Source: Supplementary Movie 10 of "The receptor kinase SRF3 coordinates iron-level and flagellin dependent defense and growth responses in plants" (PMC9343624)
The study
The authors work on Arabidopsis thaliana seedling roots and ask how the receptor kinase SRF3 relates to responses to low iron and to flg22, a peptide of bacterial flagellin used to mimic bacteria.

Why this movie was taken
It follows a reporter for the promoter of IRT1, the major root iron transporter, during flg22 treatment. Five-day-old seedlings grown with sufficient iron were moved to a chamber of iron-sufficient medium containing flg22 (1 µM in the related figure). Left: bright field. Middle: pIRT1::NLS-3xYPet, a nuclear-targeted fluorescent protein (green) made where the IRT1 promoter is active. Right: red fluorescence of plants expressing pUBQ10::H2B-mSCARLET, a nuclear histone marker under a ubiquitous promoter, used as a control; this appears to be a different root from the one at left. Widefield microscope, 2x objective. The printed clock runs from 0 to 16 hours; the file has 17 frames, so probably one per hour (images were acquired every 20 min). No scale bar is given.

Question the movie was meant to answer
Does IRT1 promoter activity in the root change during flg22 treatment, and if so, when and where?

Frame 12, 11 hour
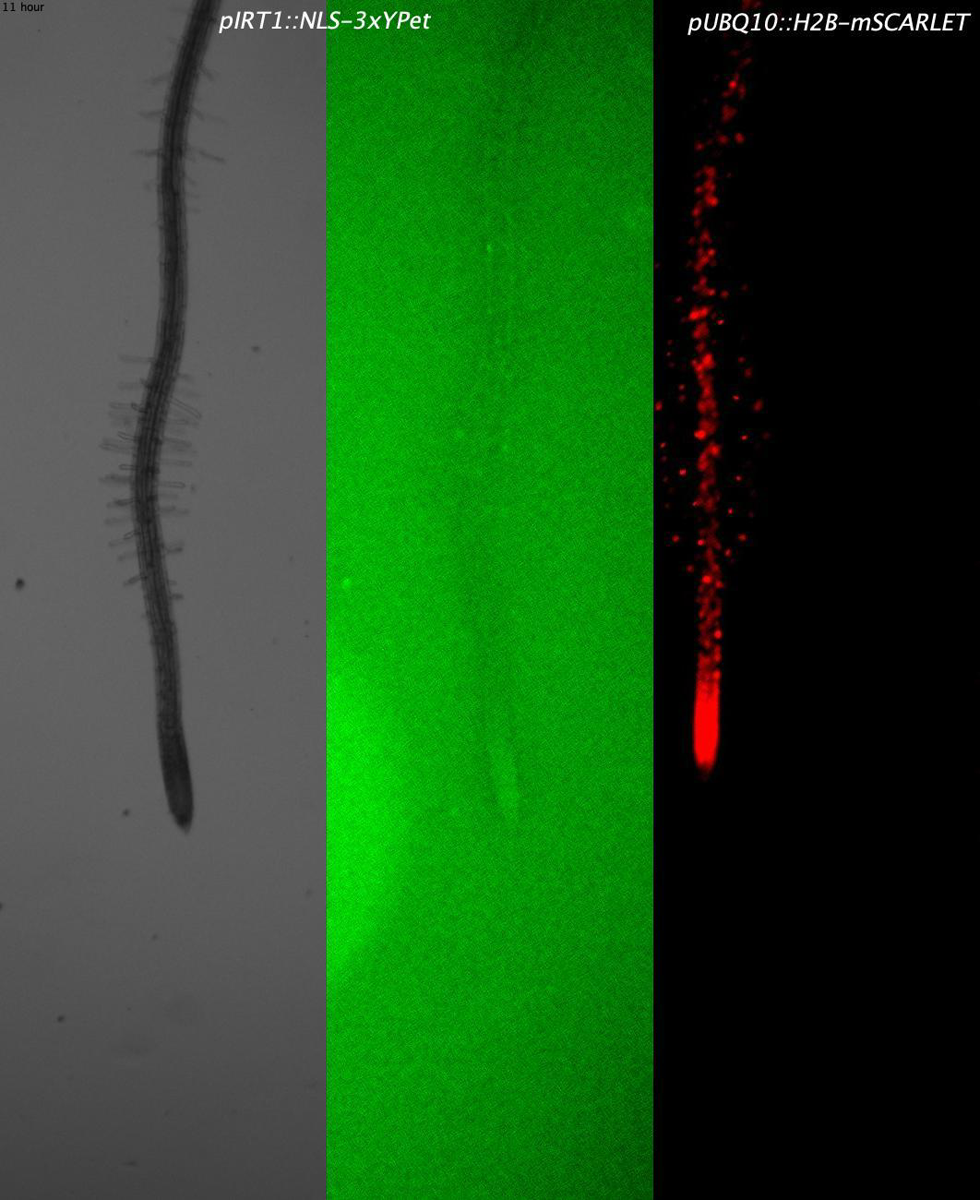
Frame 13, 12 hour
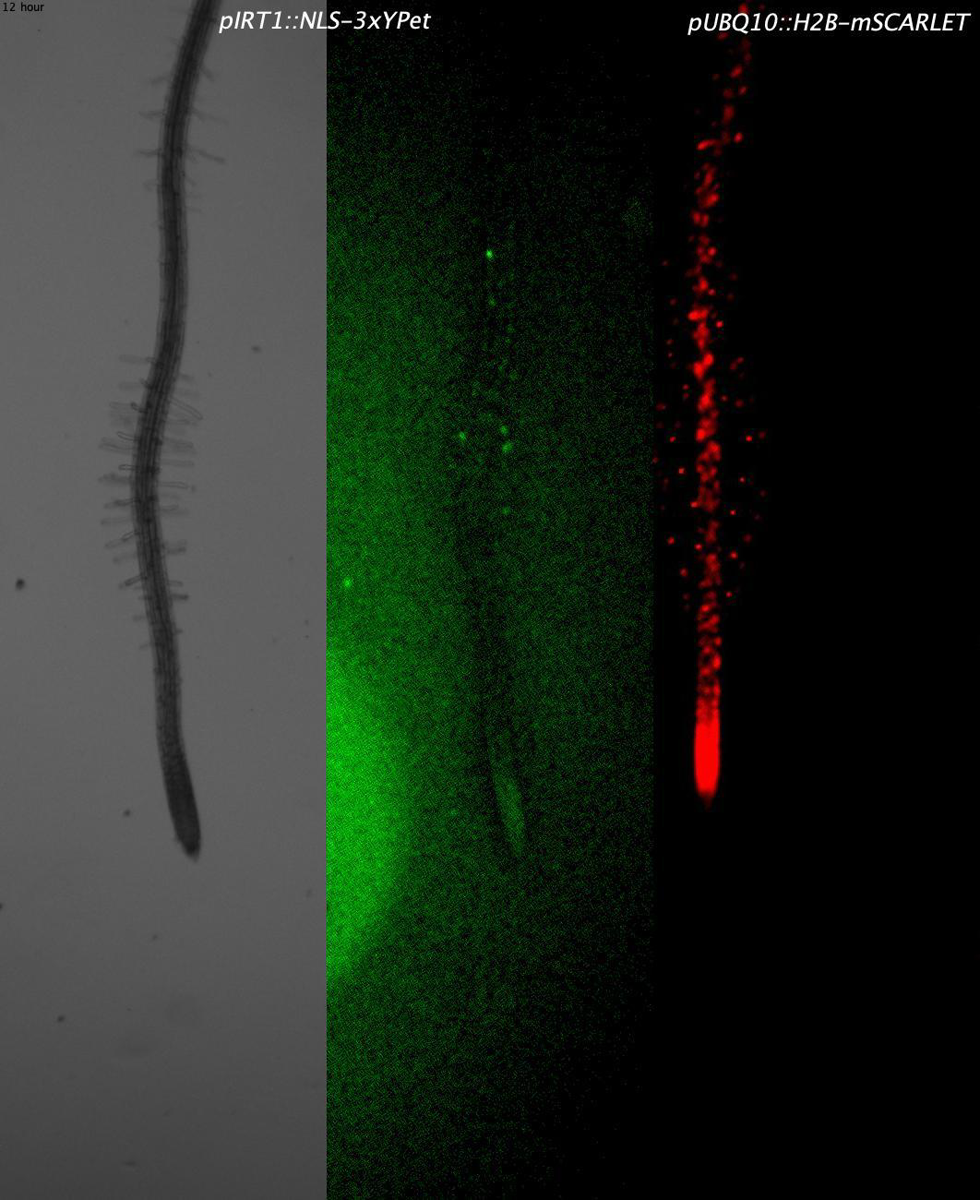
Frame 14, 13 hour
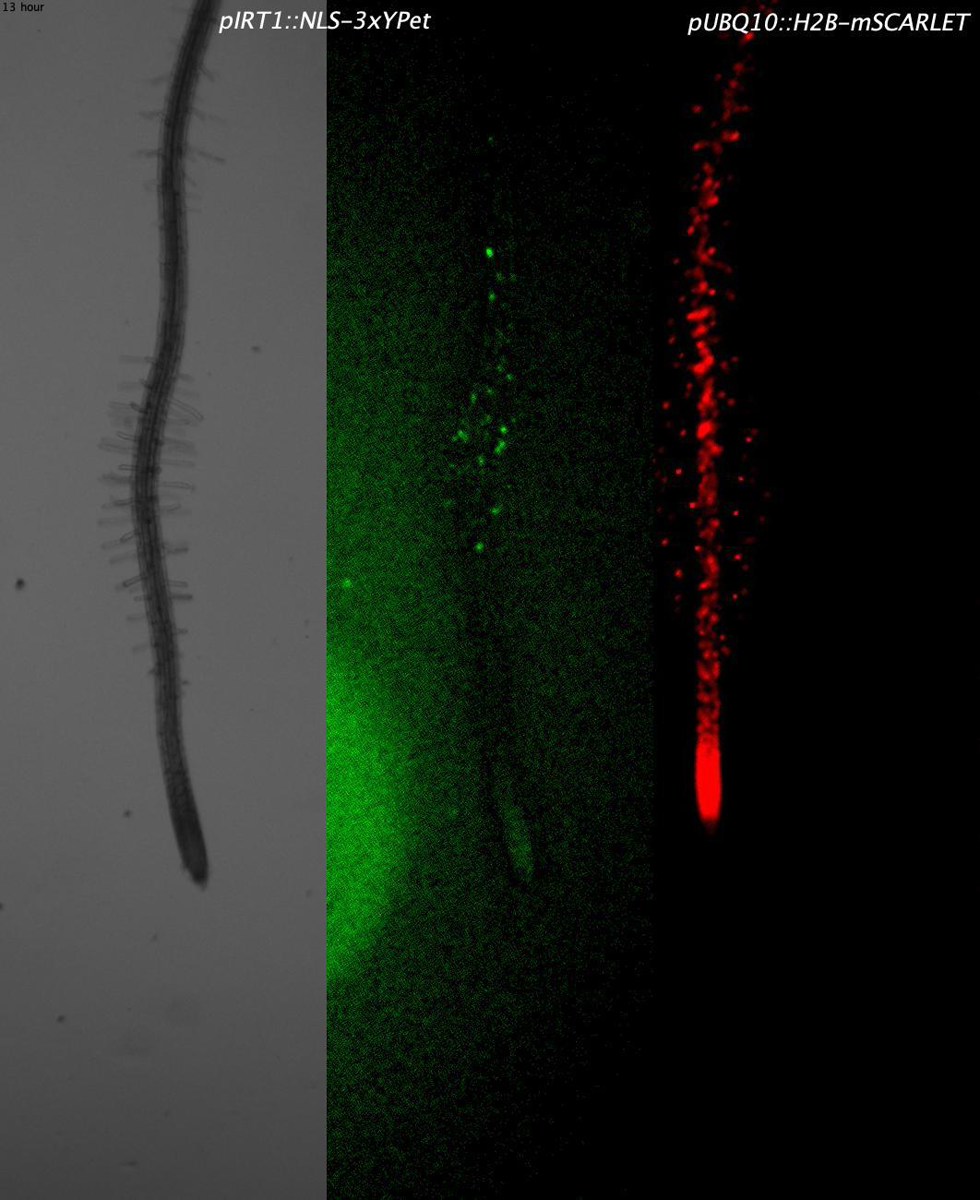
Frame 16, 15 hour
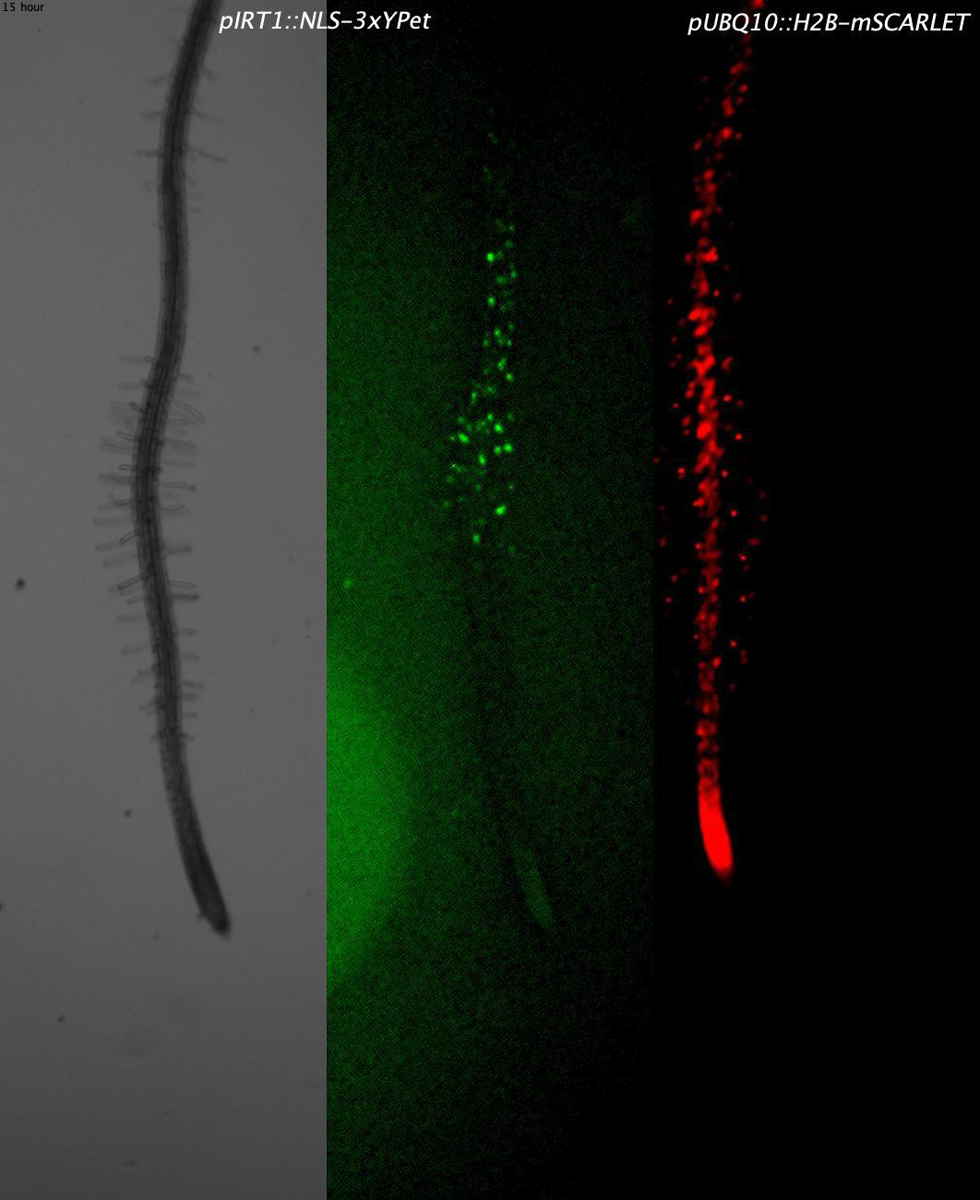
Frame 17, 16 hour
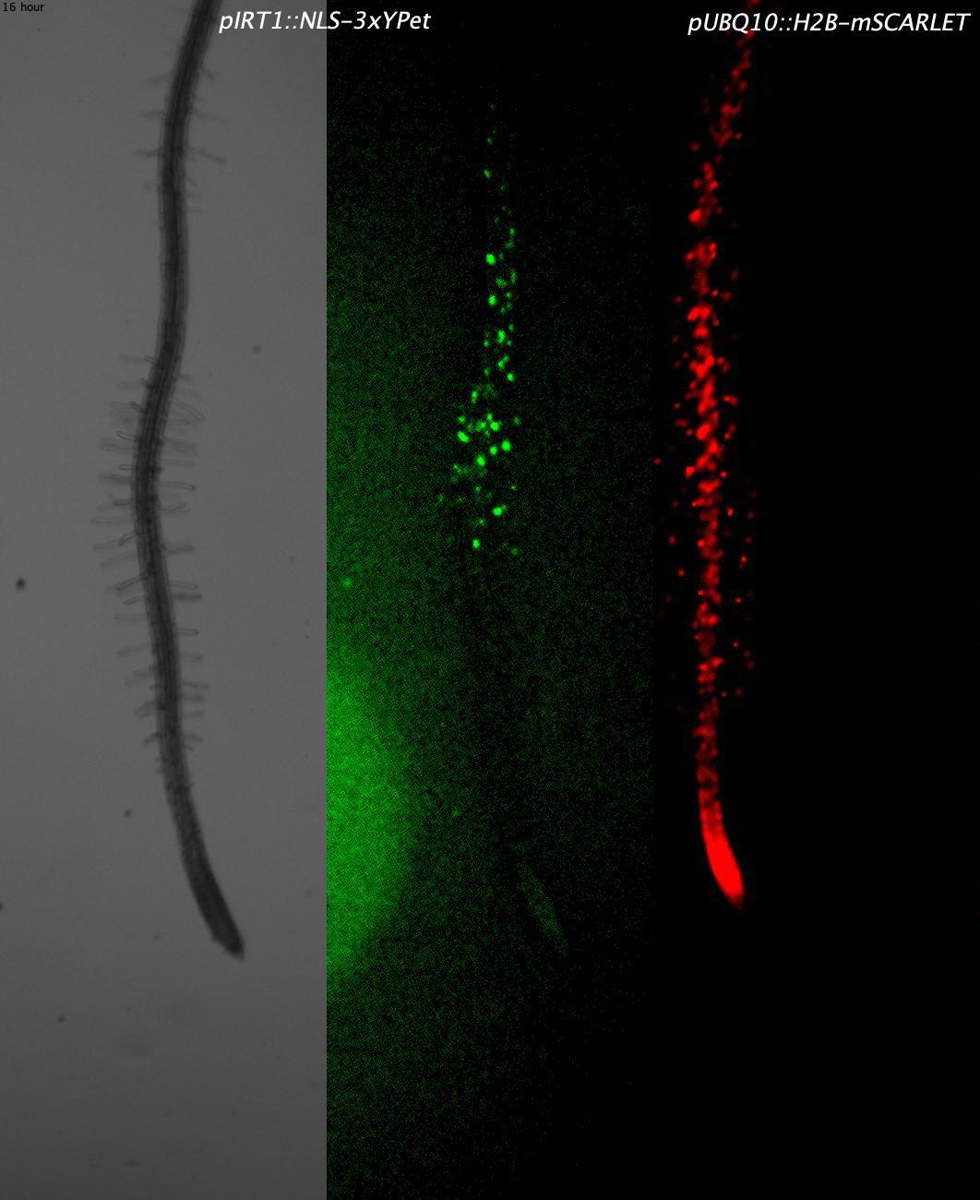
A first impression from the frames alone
The IRT1 response has a fixed tipward edge that younger hair-bearing cells do not cross, as if cell stage at flg22 exposure set the response. Seen: the most tipward clear nuclei appear by 13 h and stay at nearly the same tissue position through 16 h, while the tip advances and epidermis tipward of the edge keeps making hairs without becoming positive. The edge lies a little beyond the tip's starting position. Inference: judged by where new hairs usually appear behind the tip, edge cells entered the hair zone only about 8 to 10 h into treatment, yet were positive a few hours later. Cells just tipward matured soon after and stayed negative for a longer time. A fixed delay after maturation therefore fits poorly. Possible causes are memory of being near the transition zone at exposure, FLS2 desensitisation or loss of active peptide before later cells became competent, or a transient systemic or iron signal that had ended. The background explains none of these. The companion low-iron root, whose limit follows the tip, makes a permanent maturity limit less likely.

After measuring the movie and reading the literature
Iron-gene glow stops advancing; cause not shown
In one flg22-treated root the front of cells switching on the iron-uptake reporter stayed almost still for three hours while the tip grew on, but it ended about as far behind the tip as the front in one low-iron root, so the movie cannot show that cells remember their stage at exposure.

The tests that would decide the cause could not be run: there is one flg22 reporter root, no second such movie, no staggered or renewed flg22, and no frames after 16 h. What follows separates the stall, which is seen, from its cause, which is not.

In 1 of 1 flg22 root the IRT1 reporter comes on at about 11-12 h in nuclei of the hair zone. The most tipward nucleus lies at row 546 at 13 h and 551 at 16 h, while the tip advances 70 px. The mature root does not slide, and hairs form some 200 px beyond the edge. Bright synthetic nuclei placed in that gap are always detected; very dim ones would be missed at 13-14 h. The edge is not wholly frozen: a dim nucleus on its tipward side appears at 14 h, and a fainter candidate lies about 20 px beyond.

The first reader inferred that stage at exposure sets the response, partly because the low-iron front follows the tip. Along the root, however, the flg22 edge is 348 px behind the tip at 13 h and 420 px at 16 h, and the low-iron edge 382-464 px at 11-16 h. The flg22 edge began closer to the tip and only reached the low-iron range as the movie ended. Estimated delays from hair emergence also overlap. A maturity limit reached in steps therefore remains the simplest reading, at about 45%.

Several measurements speak against it. The low-iron front stalled in 1 of 7 two-hour windows, at strict threshold only, and in 0 of 6 three-hour windows; it always advanced at least 76 px in three hours, against 5 px under flg22. At 16 h the flg22 edge is 33 px farther behind its tip than the low-iron edge, and the gap was growing. A constant 4.5 h delay would place the flg22 edge 66-116 px farther tipward than seen. A fading signal, lost peptide, desensitised receptors, delayed competence and memory all remain possible.

The response as a whole had not ended: positive nuclei brightened relative to a fixed speck, and more roots were switching on up to 16 h (Supplementary Fig. 10a). The iron-sufficient root shows no band.

The paper counts positive roots and does not describe the edge in the parts read. Developmental gating of flg22 responses is known for immune reporters and depends on medium. What is left is a three-hour stall of an IRT1 front in one root. Recording many roots to 30 h would show whether the edge moves on.

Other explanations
1. Transient signal, FLS2 desensitisation or peptide loss, so later cells miss it: about 22%. For: front much slower than in the low-iron root. Against: positive nuclei still brighten to 16 h and the percentage of responding roots rises to 16 h (Supplementary Fig. 10a), though neither tests younger cells. No receptor or peptide data. 
2. Memory of cell stage at exposure: about 17%. For: edge stays on the same tissue, 75-80 px tipward of the tip's starting row (471). Against: edge cells being near the meristem at exposure is only inferred; a more tipward nucleus appears at 14 h and a faint candidate beyond it; 1 root. 
3. flg22 delays competence of younger cells: about 10%. Not separable here. 
4. Artefact (focus, lamp blob, scaling, drift): about 3%. Against: tissue registration, synthetic nuclei, fixed speck, sharp hairs in bright field tipward of the edge. Green focus there was not independently proven. 
Remaining 3%: other.

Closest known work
Nearest opened: PMC7042715 (passages): after 6 h flg22, immune reporters respond in root cap and transition/elongation zone and little or not in differentiated cells. Same: developmental stage gates flg22 output. Left as new: following an IRT1 front against the growing tip during flg22, seen in 1 root with cause untested. 
PMC9343624 (source, opened): flg22 activates pIRT1 in about a third of roots; no front. 
PMC7474276 (opened, passages): the same immune reporters respond in all zones on another medium. 
PMC5626561 (opened, passages): most reporters strongest in transition and differentiation zones; fixed time points. 
PMC5765484 (opened, passages): IRT1 induced by WCS417, auxin-dependent; no front. 
PMC6639660 (abstract only): transient iron-deficiency response after WCS417. 
Word searches of titles and abstracts cannot exclude a paper that tracks the front.

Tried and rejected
Drift of mature tissue (rejected). Bright nuclei hidden by scaling (rejected; very dim ones at 13-14 h not excluded). Strict fixed lag after hair emergence (fits poorly at 14-16 h). Low-iron root as evidence against a maturity limit (weakened: edge-to-tip distances converge). Low-iron pause as proof that a 3 h stall is ordinary (not upheld: 0 of 6 three-hour windows, and threshold-dependent). Raw intensity between frames (unusable; ratio to the fixed speck used instead).

